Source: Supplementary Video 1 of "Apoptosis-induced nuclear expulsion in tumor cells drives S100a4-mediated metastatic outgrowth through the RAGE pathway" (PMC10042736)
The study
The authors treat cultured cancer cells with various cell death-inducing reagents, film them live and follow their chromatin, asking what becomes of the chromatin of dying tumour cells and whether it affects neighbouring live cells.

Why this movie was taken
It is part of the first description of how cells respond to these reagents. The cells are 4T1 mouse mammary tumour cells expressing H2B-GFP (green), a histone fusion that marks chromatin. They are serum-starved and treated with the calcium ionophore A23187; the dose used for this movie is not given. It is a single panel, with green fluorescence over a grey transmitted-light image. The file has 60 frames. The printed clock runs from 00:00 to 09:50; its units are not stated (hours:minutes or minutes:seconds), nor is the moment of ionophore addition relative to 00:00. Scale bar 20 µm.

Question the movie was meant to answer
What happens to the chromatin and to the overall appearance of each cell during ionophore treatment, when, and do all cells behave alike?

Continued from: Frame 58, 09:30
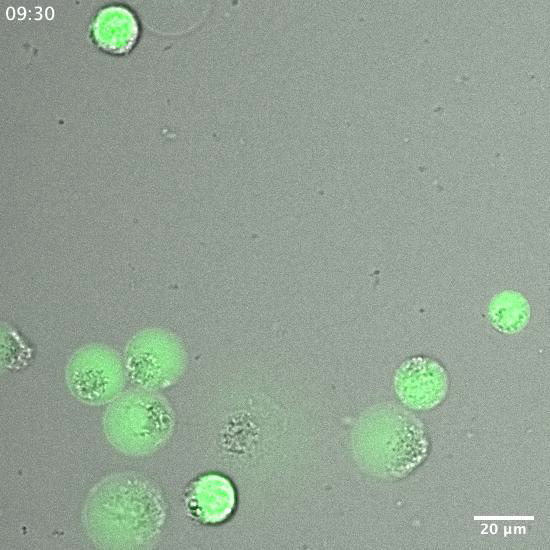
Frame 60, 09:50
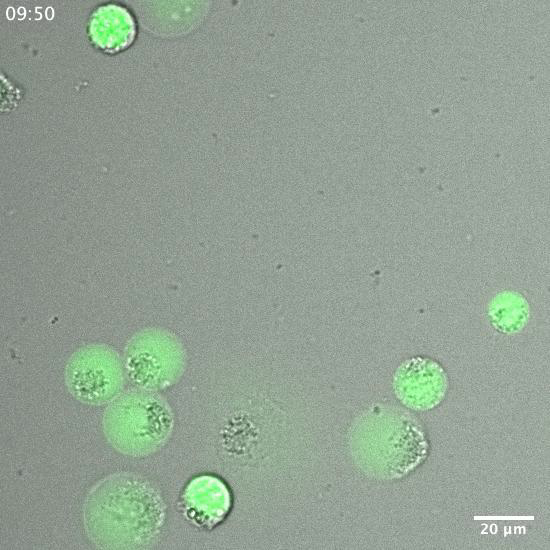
The late ballooner beside the upper cell now opens its nucleus, repeating the sequence long after the first cells. Its exposed bleb held no visible H2B-GFP at 09:30; by 09:40 signal enters from the cell body, brightest near the field edge, and by 09:50 it fills the visible part fairly evenly. The outline persists at a similar size, so the nuclear barrier has probably failed while the remaining envelope still restrains loosened chromatin or shed histone. A few bright spots within it shine in transmitted light without extra H2B-GFP, so they are probably refractile organelles rather than compact chromatin. Filling of the bleb follows its first appearance at 08:00 by about 01:40 on the clock, again showing a variable delay.

The trio and other opened cells hold their plateau, and the ruptured cell's faint cloud remains. The upper cell and the rolling lowest partner end with confined chromatin. Most followed cells thus swell and then open their nuclei, but only two visibly disperse chromatin outside, and none shows apoptotic fragmentation. The cause of the differing timing remains untested.

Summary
A23187 carries calcium down its steep gradient into these H2B-GFP-marked 4T1 cells. Most then probably lose volume control, with water and salt entering. At 00:00 all eleven followed cells confine their chromatin to rounded nuclei. Early blebbing is reversible; from 00:20 cells swell and several push out large, clear blebs. The first cell ruptures at 00:30, and its chromatin expands into a cloud that nearly fades away; its granular remnant is lost at 05:50, when the field is jolted. From 00:50 to 01:40 other nuclei widen and lose their edges, and H2B-GFP spreads inside the cell outlines, filling the third trio cell's bleb by about 03:00. The lowest ballooned cell opens at 03:40. The late ballooner blebs at 08:00, and its H2B-GFP enters the bleb at 09:40. Opened cells then sit at a plateau, with loosened chromatin, or histone shed from it, held by a remaining envelope. The large-blebbed cell's envelope fails at 05:50, and its chromatin disperses slowly around clumped granules. Two cells, the upper cell and the lowest partner, still confine their chromatin at 09:50. Calcium, membrane permeability and the responsible enzymes were not measured.

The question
The movie answers partly. The usual course is swelling or ballooning, loss of nuclear confinement, then spread of H2B-GFP within the outline, without visible apoptotic fragmentation (00:20 to 03:00; compare 00:00, 01:10 and 05:40). Such fragments would be recognisable: a companion movie of Raptinal-treated 4T1 cells shows them. Their absence does not exclude caspase activity. Cells do not behave alike: nine of eleven open, between 00:30 and 09:40, but only two visibly disperse chromatin outside (from 00:30 and 05:50), and two never open. In a companion movie of Padi4-knockout 4T1 cells given A23187, the few cells followed to the end show no expanding cloud or evenly filled sphere, which suggests that PAD4 helps loosen chromatin here. The lowest ballooned and late cells are partly outside the field, so their leakage could be missed. The 09:20 frame cannot be used for chromatin. Unstated clock units, addition time and dose, and no untreated control, leave absolute timing and ionophore dependence unresolved.

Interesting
First, opened cells hold their chromatin for long periods, and one then ruptures within one interval. In neutrophils making extracellular traps, swelling chromatin also fills the cell before the membrane breaks, and small cells break sooner [PMC6138659]; here a 28 µm cell broke while a 15 µm one held, though a jolt at 05:50 may have contributed. Membrane breakdown may instead be separately controlled, as by NINJ1 in other dying cells [PMC10307626]. The plateau is clear, the mechanism a guess. Test with a membrane marker, impermeant dyes of graded size, and NINJ1 loss.

Second, granular organelles stay packed at one side in many opened cells while H2B-GFP fills the rest, and remain clumped even after rupture. A surviving cytoskeletal or organelle mesh may hold them. The pattern recurs in drifters; the cause is uncertain. Test by labelling mitochondria, vimentin and actin, and disrupting each filament system.

Third, H2B-GFP often fills opened cells almost evenly, and the lowest ballooned cell's began escaping on one side. It could be decondensed chromatin or shed histone leaving through a local breach. In ionophore-treated neutrophils, nuclear decondensation needs both PAD4 and calpain [PMC6817590]. I am moderately sure of the breach and unsure of the identity. Test with a DNA label, FRAP, lamin imaging, and PAD4 or calpain inhibition.

